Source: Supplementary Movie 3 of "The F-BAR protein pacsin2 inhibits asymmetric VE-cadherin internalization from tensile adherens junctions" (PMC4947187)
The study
The authors use cultured human umbilical vein endothelial cells (HUVECs) to ask where pacsin2, a protein that binds curved membranes, is found at VE-cadherin-based junctions, and what it does there. They distinguish linear adherens junctions from focal adherens junctions (FAJs), which are interrupted, lie perpendicular to the cell border and connect to radial actin bundles.

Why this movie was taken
It is part of a set in which actomyosin tension on the junctions is altered with drugs. Live HUVECs express pacsin2-GFP and α-catenin-mCherry (marker of adherens junctions). The Rho-kinase inhibitor Y-27632, used to lower cytoskeletal tension, is added at 90 s; a label "+ Y-27632" is printed in the later part. Three panels: left pacsin2-GFP (grey), middle α-catenin-mCherry (grey), right merge (pacsin2 green, α-catenin red). Widefield, 63x oil objective, one frame every 30 s; clock in min:s, 00:00 to 19:30. No scale given.

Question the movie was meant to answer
Do the junctions and the pacsin2 signal at them change after Rho-kinase is inhibited, and if so how and when?

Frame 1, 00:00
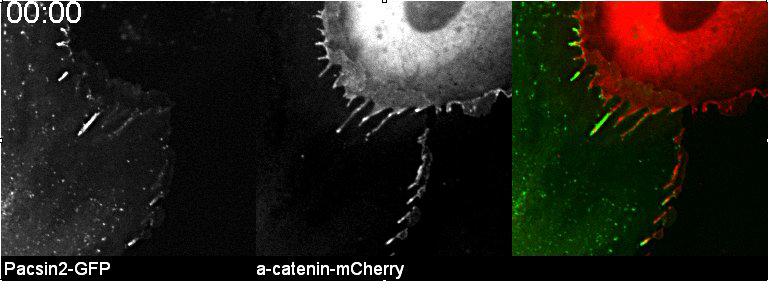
Three endothelial cells meet here, held together by VE-cadherin, whose intracellular partner α-catenin couples the adhesion complex to actin. Rho-kinase normally keeps myosin II active, largely by inhibiting myosin phosphatase, so radial actin bundles pull on these contacts. Where the pull is oblique or perpendicular to the border, junctions become FAJs and the membrane is drawn into narrow, curved folds that an F-BAR protein such as pacsin2 can bind. Y-27632 will test whether these structures and their pacsin2 need that tension.

The upper cell, rich in cytosolic α-catenin-mCherry, sends α-catenin-lined fingers into its left neighbour, and the border between the left and lower right cells is broken into short, slanted segments. Pacsin2-GFP is mostly in the left cell, so its signal on the fingers probably coats that cell's membrane around them. One finger bears an intense pacsin2 rod that runs just past its α-catenin tip, while adjacent fingers carry faint lines. In other endothelial work PACSIN2 marks the rear of asymmetric junctions, on the pulled follower cell (PMC8110786), which would make the upper cell the puller.

The two cells also overlap broadly: beyond the fingers, the left cell's thin lamella lies across the upper cell, and α-catenin texture fills that band up to the lamella's edge, so adhesion probably spans the overlap. Tension itself is inferred from junction shape.

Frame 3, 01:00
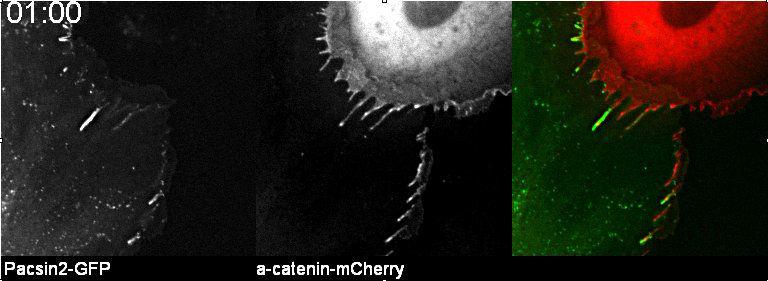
Before any drug, these junctions are already turning over, so FAJs at baseline are in a dynamic balance of pulling, slipping and membrane protrusion. The two longest fingers of the upper cell shorten steadily as their tips draw back toward it. One leaves a small α-catenin spot in place as its tip withdraws, probably a scrap of adhesion that stayed attached or was taken up by the left cell.

Pacsin2 follows its own course on individual fingers. The short rod on the upper part of the border shrinks to a dot within a minute while its α-catenin finger persists, so adhesion can outlast pacsin2. The intense rod remains, shifting slightly with its retreating finger.

Along the lower border, a thin lamella carrying faint pacsin2-GFP, so probably the left cell's, spreads between and past the slanted segments, which keep their orientation and pacsin2. Any effect of Y-27632 must therefore exceed this spontaneous remodelling.

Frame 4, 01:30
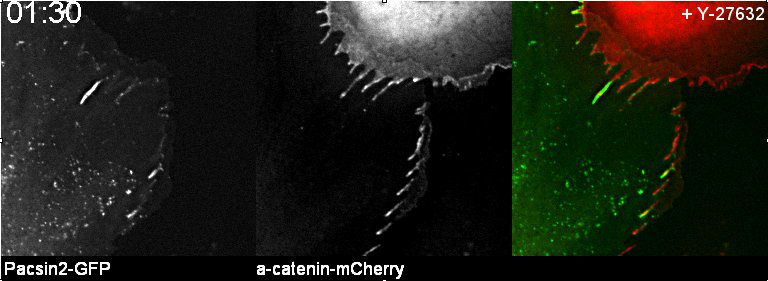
Y-27632 has just been added, and the junctions have had no visible time to respond, so this frame serves as the zero point of the drug phase. The whole field jumps together at the addition, a stage shift, so movement has to be judged between neighbouring structures.

Measured that way, the upper cell's fingers draw back slightly toward it, most clearly the one that left the α-catenin spot, continuing the retraction that began before the drug. The spot itself stays put. The slanted FAJ segments of the lower border keep their orientation, and the thin lamella still lies beyond them.

Pacsin2 still forms the intense rod on its finger and still marks the lower segments, so its membrane association persists at drug addition. Puncta in the left cell look crisper and more numerous, but a focus change with the shift could explain that; new vesicle formation cannot be inferred yet.

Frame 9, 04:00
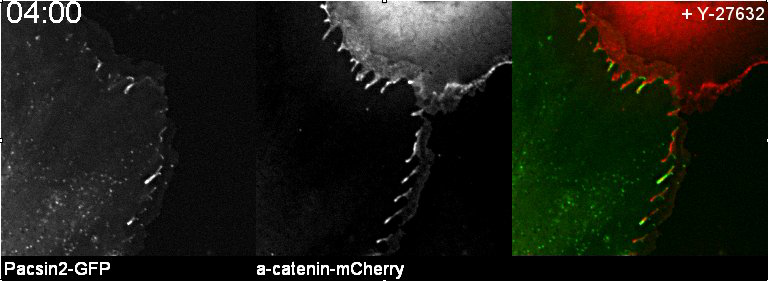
Within 2.5 minutes of Rho-kinase inhibition, the balance is shifting from pulling toward protrusion, as expected if myosin II activity is falling. The finger with the intense pacsin2 rod responds first: its rod lost less than a tenth of its area in the 90 s before the drug, then shrinks from tip toward base to a dot by 03:00 and is gone by 03:30, while the finger tip retreats about three times faster than before. This acceleration fits the fold losing its tension, but neighbouring fingers shorten at their earlier pace or slower, so the response is local.

The clearer new behaviour is at the three-cell corner: after about 03:00 the upper cell pushes out a broad, ruffled α-catenin-mCherry lamella that nearly reaches the top of the lower border by 04:00. Lower contractility probably lets Rac- and Arp2/3-driven actin dominate.

FAJs have not collapsed, and pacsin2 can still be recruited. The lower segments largely keep their slant, the pacsin2 rod on one of them lengthens by about half at 03:30–04:00, and a neighbouring upper finger gains a rod over its outer part by 03:00. Puncta fade although α-catenin stays nearly as sharp, so defocus is not an obvious explanation.

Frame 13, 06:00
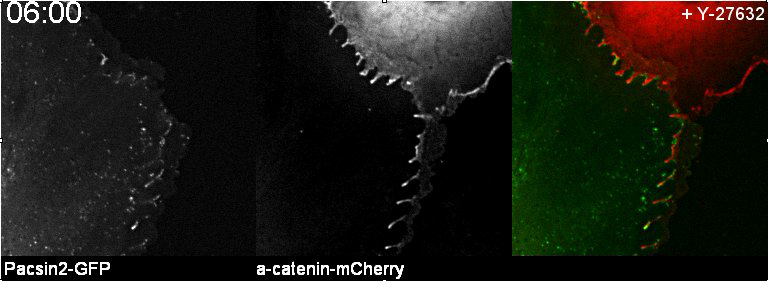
About 4.5 minutes into Rho-kinase inhibition, pacsin2 is separating from adhesion: it leaves the FAJs faster than α-catenin does. The intense pacsin2 rod on the lower border holds until about 05:00–05:30, then thins and breaks up by 06:00, yet its α-catenin segment remains. An upper finger that already carried pacsin2 at 04:00 is brightest around 05:00–05:30 and then dims, so recruitment is still possible but brief. Falling tension probably relaxes the membrane curvature pacsin2 binds before the cadherin–catenin complex disassembles.

The adhesions persist but change geometry. One lower segment, oblique to the border at 04:00, swings to nearly perpendicular by 06:00, while others turn less. Nearer the corner, α-catenin forms a more continuous stretch with a thin pacsin2 line along it, the first sign of a linear junction there.

Protrusion is redistributed. The left cell's thin lamella along the lower border widens by about 70% near the three-cell corner, whereas its overlap on the upper cell begins to narrow. The upper cell's lamella meets the top of the lower border, and ruffling along the upper–right border subsides into a smoother α-catenin line.

Pacsin2 puncta now appear close behind the lower junctions; whether they come from the dissolving rods is unresolved.

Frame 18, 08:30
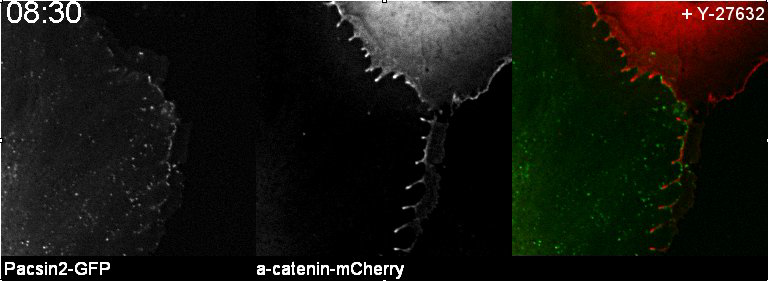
Seven minutes into Rho-kinase inhibition, strong pacsin2 rods have left the FAJs while the adhesions themselves persist. Pacsin2 fades from the upper cell's finger by 07:00. The last bright rod, on a low segment of the lower border, holds until 07:00, shrinks to a short remnant at 07:30 and is no longer a strong rod by 08:00, yet α-catenin still marks that segment. The loss is staggered, so each fold probably relaxes or sheds its coat separately. Rods also come and go on lasting contacts in untreated cells of the same study, but there new strong rods keep forming.

Pacsin2 is relocating rather than vanishing: a thin line now follows the continuous α-catenin stretch near the three-cell corner, and puncta gather in the left cell beside the corner from about 07:30.

The adhesions remodel in two ways. The upper cell's fingers nearest the corner lie more along the border, a local shift toward linear junction shape, while the lower segments thin and turn further from oblique toward perpendicular.

Protrusion is not one-way: the upper cell's lamella withdraws from the corner from about 07:00, leaving α-catenin strands, as the left cell's pacsin2-rich edge gathers there. The left cell's lamella widens lower down, but its overlap on the upper cell keeps narrowing. The dark patch at the corner could be covered by another, dimly labelled cell, so a true gap is unproven.

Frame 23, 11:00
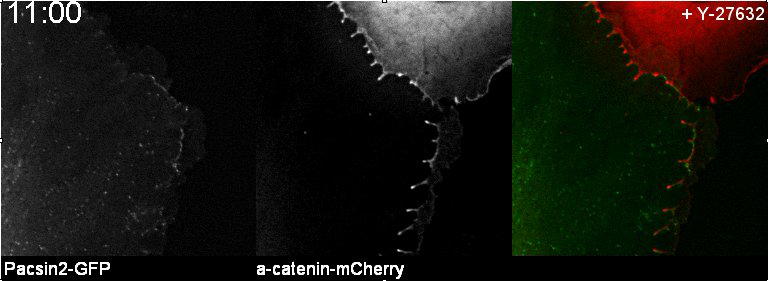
About nine and a half minutes into Rho-kinase inhibition, these cells are probably joining separate pulled contacts into more continuous junctions without fully dismantling the FAJs. Between the upper and left cells, the stubs nearest the three-cell corner are linked by a nearly continuous α-catenin line along the border. Stubs farther away still point into the left cell, and on the lower border short side branches stand out from the α-catenin stretch that links their bases. Existing cadherin clusters evidently outlast the lost contractile drive.

Pacsin2 now forms thin lines along these linear stretches, not rods on the FAJs. Its puncta build up in the left cell beside the corner, peak around 09:30, and thin out by 11:00. Bleaching does not explain this, because the left cell's diffuse pacsin2-GFP, measured above background, stays almost constant meanwhile. They could be short-lived endocytic carriers, or coats on membrane reshaped where the upper cell's protrusion withdrew.

The left cell's lamella along the lower border narrows by 09:30, then spreads outward and up to the corner, consistent with protrusion outpacing contraction. Its long-standing overlap on the upper cell, in contrast, has retreated to roughly half its area at drug addition and is now widest as a patch beside the corner. Low contractility therefore does not simply make every edge advance.

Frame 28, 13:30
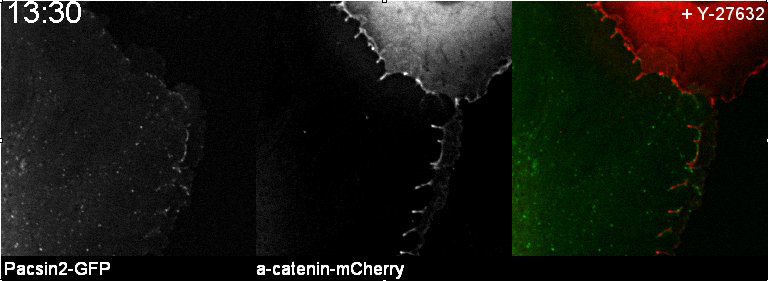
About 12 minutes into Rho-kinase inhibition, the junctions have become a hybrid: FAJ remnants persist, joined by linear stretches. Along the upper part of the lower border, α-catenin connects the bases of neighbouring branches, and a thin pacsin2 line follows that link instead of forming rods on the branches. The segments below remain separate, but one now stands nearly perpendicular to the border and others keep turning that way. The whole contact line is also creeping outward relative to α-catenin spots inside the left cell, so cadherin clusters persist without being static.

Pacsin2 can still assemble, but only weakly and briefly. A diffuse patch brightens near the three-cell corner around 11:30–12:00, dims, and by 13:30 is a faint curved line shared with α-catenin, probably where membranes of the two cells fold against each other. Puncta had partly returned by 11:30, so their thinning at 11:00 was not a lasting loss.

Protrusion is redistributing: the left cell's lamella narrows near the corner but forms a more even strip along the border, while α-catenin extends down from the corner toward it. The overlap on the upper cell shrinks only slowly now; its outer edge beside the corner holds while the rest of that border has tightened to a thin line.

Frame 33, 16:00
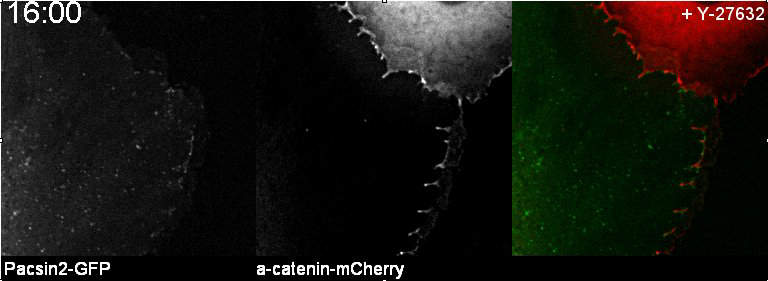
About 14.5 minutes into Rho-kinase inhibition, the adhesions survive as a slowly moving scaffold while the membrane around them keeps protruding. The lower contacts continue to creep outward, by about a quarter of a contact length since 13:30, and several turn further toward perpendicular, so the low-tension hybrid is still remodelling. The upper cell's stubs change little, and the link between branch bases persists, slightly weaker by 16:00.

α-Catenin forms a faint mesh with an outer edge across the left cell's lamellar strip and across its overlap on the upper cell. This has accompanied both lamellae since before the drug. In the strip α-catenin is many times brighter than in the left cell's interior, whereas pacsin2-GFP there is dimmer than in the interior, so thickness or cytosol cannot account for it. The probable explanation is adhesion across overlapping membranes, like the VE-cadherin plaques that form where junction-associated lamellipodia overlap a neighbour (PMC7815704). These plaques apparently do not need high Rho-kinase activity.

The upper cell starts a new ruffle beside the three-cell corner from about 15:00, which advances modestly by 16:00. Pacsin2 flares near the corner at 14:30 and fades by 15:00, while its line on the linear link dims. No FAJ regains a lasting rod.

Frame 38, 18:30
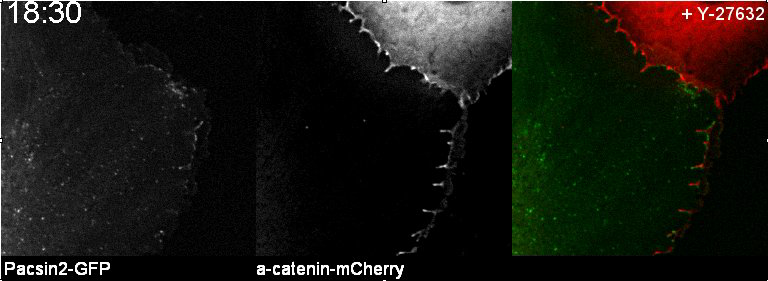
Seventeen minutes into Rho-kinase inhibition, pacsin2 is still recruited dynamically, but mainly to active membrane rather than to the persistent FAJ remnants. Beside the three-cell corner, pacsin2 puncta gather in the left cell from about 16:30–17:00, form a dense, partly ring-like cluster by 18:00 and loosen by 18:30. This repeats the accumulation of about 09:30 at the same corner and is about as strong. Over the same period the upper cell's ruffle flattens, and faint α-catenin haze extends past its border into that area. Probably the upper cell's thin protrusion indents or slides along the left cell, creating curved membrane that pacsin2 coats; endocytosis of overlapping membrane is an alternative. Recurrence at an active corner favours a link to membrane remodelling over a one-time drug response.

The α-catenin arc at the edge of the overlap on the upper cell becomes less distinct after 17:00, although the left cell's lamella and fainter α-catenin texture remain, so adhesion there is probably reorganizing rather than lost. The strip along the lower border narrows somewhat, while α-catenin thickens at the corner.

The lower FAJ remnants, now mostly standing nearly perpendicular to the border, and their basal link persist. Short, weak pacsin2 marks near a few of them at 18:30 show that association with FAJ remnants is not completely abolished.

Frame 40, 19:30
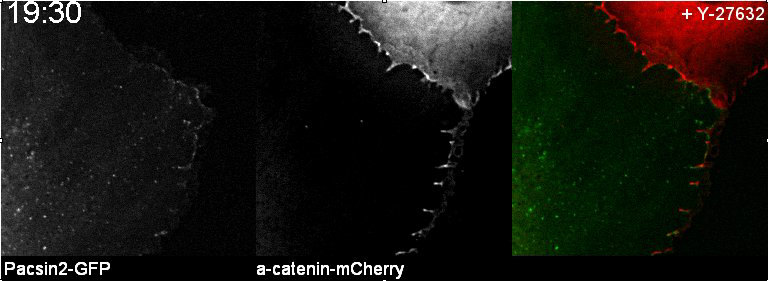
Eighteen minutes into Rho-kinase inhibition, membrane remodelling is still active at the three-cell corner while the older adhesions hold. The upper cell's α-catenin thickening there broadens into a rounded bulge, and the neighbouring pacsin2 cluster loosens by 19:00. By 19:30 pacsin2 instead forms a thin line along the bulge's edge, probably where the left cell's membrane curves around it. This supports curved contact membrane as the cue, although endocytosis could have consumed part of the cluster.

Pacsin2 still follows the linear link, with short, weak marks on two FAJ remnants; on one it reaches just past the α-catenin tip. The lower contacts, now mostly near-perpendicular to the border, and the narrowed lamellar strip otherwise hardly change.

Over the movie, then, lowering Rho-kinase activity is followed within about six and a half minutes by staggered loss of strong pacsin2 rods, while FAJs persist, turn more perpendicular and are partly joined by linear junctions. Bleaching cannot account for the rod loss, because the left cell's diffuse pacsin2-GFP above background ends within about a tenth of its starting level. The limits are that some retraction preceded the drug, that single rods also turn over in untreated cells, and that tension itself was not measured.

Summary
Endothelial junctions balance actomyosin pulling against protrusion and cadherin–catenin adhesion. At 00:00 α-catenin marked slanted, interrupted FAJs, and pacsin2 formed bright rods on a few of them, probably coating the left cell's membrane folds. The left cell's thin lamella already overlapped the upper cell, with α-catenin across the overlap. The upper cell's longest fingers were slowly retracting before Y-27632 was added at 01:30.

The large upper pacsin2 rod, almost stable before addition, shrank within 30 s of it and was gone by 03:30; the last strong lower rod was a remnant by 07:30 and gone by 08:00. Two rods formed or lengthened briefly meanwhile. Many α-catenin contacts persisted. The upper cell ruffled around 03:00–06:00, and the left cell's lamella spread along the lower border while its overlap on the upper cell shrank by more than half over the movie. From about 06:00 α-catenin linked the bases of several FAJs, with thin pacsin2 lines along the links. Lower contacts turned from oblique to nearly perpendicular and crept outward by about one contact length relative to a spot inside the left cell. Pacsin2 puncta gathered at the three-cell corner in waves, strongest near 09:30 and 18:00.

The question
Yes, both change, and the timing supports an effect of Rho-kinase inhibition without proving it. Strong pacsin2 rods disappear one by one within about 6.5 minutes and none returns stably; pacsin2 persists as lines on linear stretches and as puncta. Junctions change less completely: long upper fingers shorten and linear links form, but perpendicular FAJ-like contacts remain at 19:30. Bleaching is not the cause: the left cell's diffuse pacsin2-GFP above background never falls more than about a quarter and ends near its starting level. In untreated cells of the same study single rods also vanish from lasting contacts, but new strong rods keep appearing, so the distinctive change here is the lack of replacement. Attribution is limited by retraction before the drug, a single field and no vehicle control in this field. Tension was not measured.

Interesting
FAJ-like contacts outlast strong pacsin2 and even become more perpendicular while moving outward. Earlier work puts PACSIN2 at the rear of pulled, asymmetric junctions (PMC8110786), so perpendicular shape and slow movement alone do not seem enough to recruit it. Residual tension, stable cadherin clusters or border sliding could explain the persistence. The behaviour is clear, the mechanism uncertain. F-actin and phospho-myosin imaging, laser cutting and vehicle controls would separate these.

α-Catenin is enriched across the left cell's lamellar strip and its overlap on the upper cell, before and after the drug, although pacsin2-GFP is not. This probably reflects cadherin adhesion between overlapping membranes, like VE-cadherin plaques described under junction-associated lamellipodia (PMC7815704); I am fairly confident. Live VE-cadherin imaging and confocal sections would test it.

Pacsin2 clusters recur at the three-cell corner, at about 09:30 as the upper cell's lamella withdraws and at 18:00 as its ruffle flattens, and pacsin2 then lines the upper cell's bulge at 19:30. Curved contact membrane could recruit it even at low tension, or endocytosis could be removing membrane. Recurrence strengthens the link to remodelling, but from one corner. Correlative electron microscopy, surface-labelled VE-cadherin uptake, dynamin inhibition and a curvature-binding pacsin2 mutant would distinguish them.

